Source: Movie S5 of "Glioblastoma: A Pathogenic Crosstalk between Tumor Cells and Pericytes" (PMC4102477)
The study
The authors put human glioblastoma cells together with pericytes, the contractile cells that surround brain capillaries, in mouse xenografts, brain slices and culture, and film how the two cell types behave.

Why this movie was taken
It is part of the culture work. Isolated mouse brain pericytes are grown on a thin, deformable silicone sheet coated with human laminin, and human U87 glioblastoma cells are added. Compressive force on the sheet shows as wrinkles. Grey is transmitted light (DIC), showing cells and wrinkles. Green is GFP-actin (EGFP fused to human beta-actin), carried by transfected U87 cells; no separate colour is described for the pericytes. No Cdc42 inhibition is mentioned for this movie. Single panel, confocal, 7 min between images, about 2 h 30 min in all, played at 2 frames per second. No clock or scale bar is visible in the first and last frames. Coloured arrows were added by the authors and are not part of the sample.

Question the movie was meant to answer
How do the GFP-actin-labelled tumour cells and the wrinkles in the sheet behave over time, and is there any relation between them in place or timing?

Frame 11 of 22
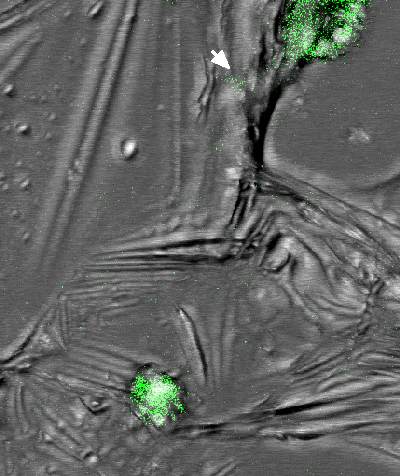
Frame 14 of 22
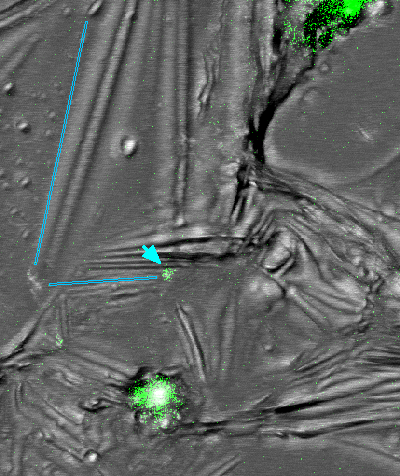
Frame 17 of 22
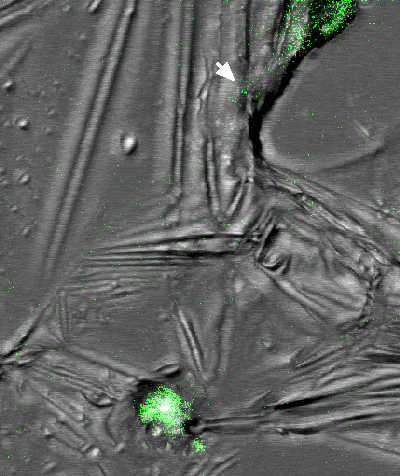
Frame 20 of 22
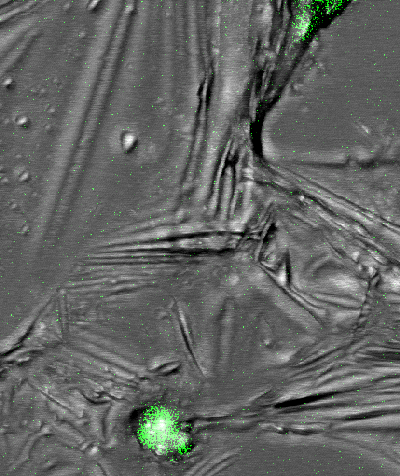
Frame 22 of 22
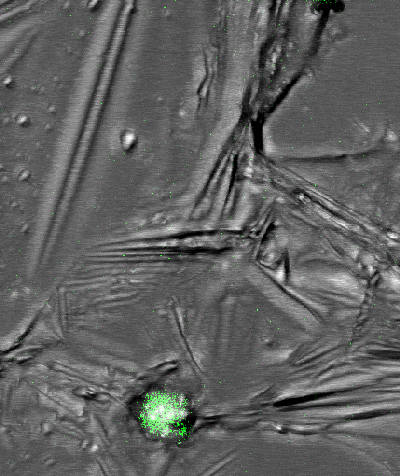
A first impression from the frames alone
Bright tumour-actin contacts switch compression between folds at the contact and the outer ridges. Seen: when the GFP-actin contact is brightest (frames 12 and 18), short dark folds stand at its tip while the long outer ridges are nearly flat. One step later (13 and 19) the GFP-actin is gone and the silicone at the tip is smooth. Faint outer lines are back in 13, deep in 14-17, and a new long fold forms between the two sites in 19-20. Inference: the process redirects compression to its own adhesion, or makes an underlying pericyte relax in one region and contract in another. The pattern is a spatial switch rather than a simple gain or loss of contractility. Only two clear episodes exist and the pericytes are unlabelled.

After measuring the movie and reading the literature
Tumour-contact "fold switch" rests on two coincidences
At two moments when a brain tumour cell's actin-rich tip is brightest, distant ridges in the soft sheet are flat, but the ridges are flat in eight other frames without a bright tip, so a contact-driven switch is not shown; the folding at the contact itself was already reported by the authors.

Brain pericytes pull on a soft sheet and wrinkle it; a tumour cell carrying GFP-actin touches the field with a process. The first reader proposed that bright contacts move compression from distant ridges to folds at the contact and back.

The decisive tests (many contacts, labelled pericytes, faster imaging, blocked contractility) cannot be run on this movie. It holds one cell and two bright contacts.

Those contacts are real. Tip GFP peaks at frames 12 and 18 and is gone a frame later. In both, the outer ridges are nearly flat (5.6 and 6.7, against 15-21 in frames 14-17) and recover after 12 strongly, after 18 only partly. At frame 12 folds above the contact double and then halve (13.1, 26.5, 13.6).

The rest of the record does not support a switch. Ten frames have flat ridges and eight of them lack a bright tip; two random frames would both be flat 19% of the time. Most ridge loss before frame 12 comes at 10-11 with tip GFP unchanged. Ridges are deepest at frames 1-2, with a weaker tip signal nearby. Tip and outer ridges are uncorrelated (rho 0.16), and 21% of circular shifts give as negative a relation. At 15-17 near folds and outer ridges are high together, and at 17-18 near folds do not gain. The fold called new in 19-20 is strong by 17. In the switch's favour, tip and outer changes lean opposite within 10-22 (rho -0.51, p 0.09), a window chosen after seeing the data.

The paper already reports the contact folds, the relaxation and waves in phase with tip actin. It also states that pericytes alone cycle their wrinkles over about 25/40 minutes and that U87 cells alone do not deform the sheet. Fig. S4C'' reveals a second, GFP-negative tumour cell whose beaded process seems, by rough alignment, to follow the dark 'unlabelled strand'. GFP is therefore an incomplete record of tumour contact, which limits both the reader's claim and my counts against it.

The other silicone movies opened have no GFP-actin. Sustained exchange between neighbouring wrinkle patches is rare there (5 of 152 and 0 of 369 pairs), by a test that detects most planted cases but would miss one brief swap.

Seen: two coincidences of bright tip with flat ridges, and one near-fold gain. Untested: any cause. Turnover independent of this tip is my preferred account (about 70%); passive mechanics (15%) and a tip-driven switch (10%) remain open. The nearest known force redistribution, in colliding neural crest cells, lowers traction at the contact.

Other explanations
1. A true switch driven by the tip: about 10%. For: 2 of 2 bright frames have flat ridges, 1 of 2 shows a matching near-fold gain. Against: ridges fall before GFP rises (10-11), near folds do not gain at 17-18 (21.2 to 19.9), 8 of 10 flat frames lack a bright tip. Cause untested.
2. Passive mechanics (a pulled fold or node takes up compression and flattens neighbours, no signalling): about 15%. For: frame 12 and the tilting fan of 18-22. Against: near folds and outer ridges high together in 15-17. Untested.
3. Focus or display change making ridges look flat: about 5%. Blank-area contrast has no unique dip at 12 or 18. Separately, GFP leaving the single confocal plane could mimic retraction; not excluded.
Contributor that can combine with any of these: a second tumour cell. Fig. S4C'' shows two MiRu+ tumour cells, one without GFP-actin, with a beaded process beside the GFP tip. By eye, my approximate alignment lays it along the dark 'unlabelled strand' toward the lower fan; not a measured registration. GFP would then miss some contacts, which also weakens my use of 'no bright tip' as 'no tumour contact'.

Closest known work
PMC4102477 (opened; source) is nearest: same cell, contacts, new folds and relaxation. Left as new: only that outer ridges are flat at the two brightest frames, which the tests do not tie to the contact.
PMC10177553 (opened, 2023 review): repeats that co-culture makes new wrinkles and destabilises old ones; no spatial exchange or timing.
PMC5988567 (opened): neural crest collisions lower traction near the cell-cell contact and redirect tension; similar idea, but traction falls at the contact, one cell type, measured traction.
PMC3653915 (opened): myofibroblast calcium oscillations with 65-84 s periods, much faster.
PMC8997287 (opened): no match for contractility, silicone or flectopodia. PMC9010416 (abstract only): wrinkles to forces.

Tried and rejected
Tip GFP against outer, mid, upper, lower and left folds by level, step change and circular shift: no robust anticorrelation. The first near-tip measure left white arrows unmasked and was replaced. Tip GFP correlates with upper near folds over all frames (rho 0.46, p 0.03) but not in 5-22 (rho 0.08), so the published contact-fold link is also thin here. Upper and outer folds are positively related over all frames (rho 0.51; 0.36 in 4-22, not significant), opposite to a switch. Step changes in 10-22, upper versus outer, are weakly negative (rho -0.36, p 0.25), in the switch's favour. The contrast measure registers the visible collapse at 3-4 (28.2 to 8.9). The neighbour-reciprocity test was first run without a positive control and rerun with planted pairs.

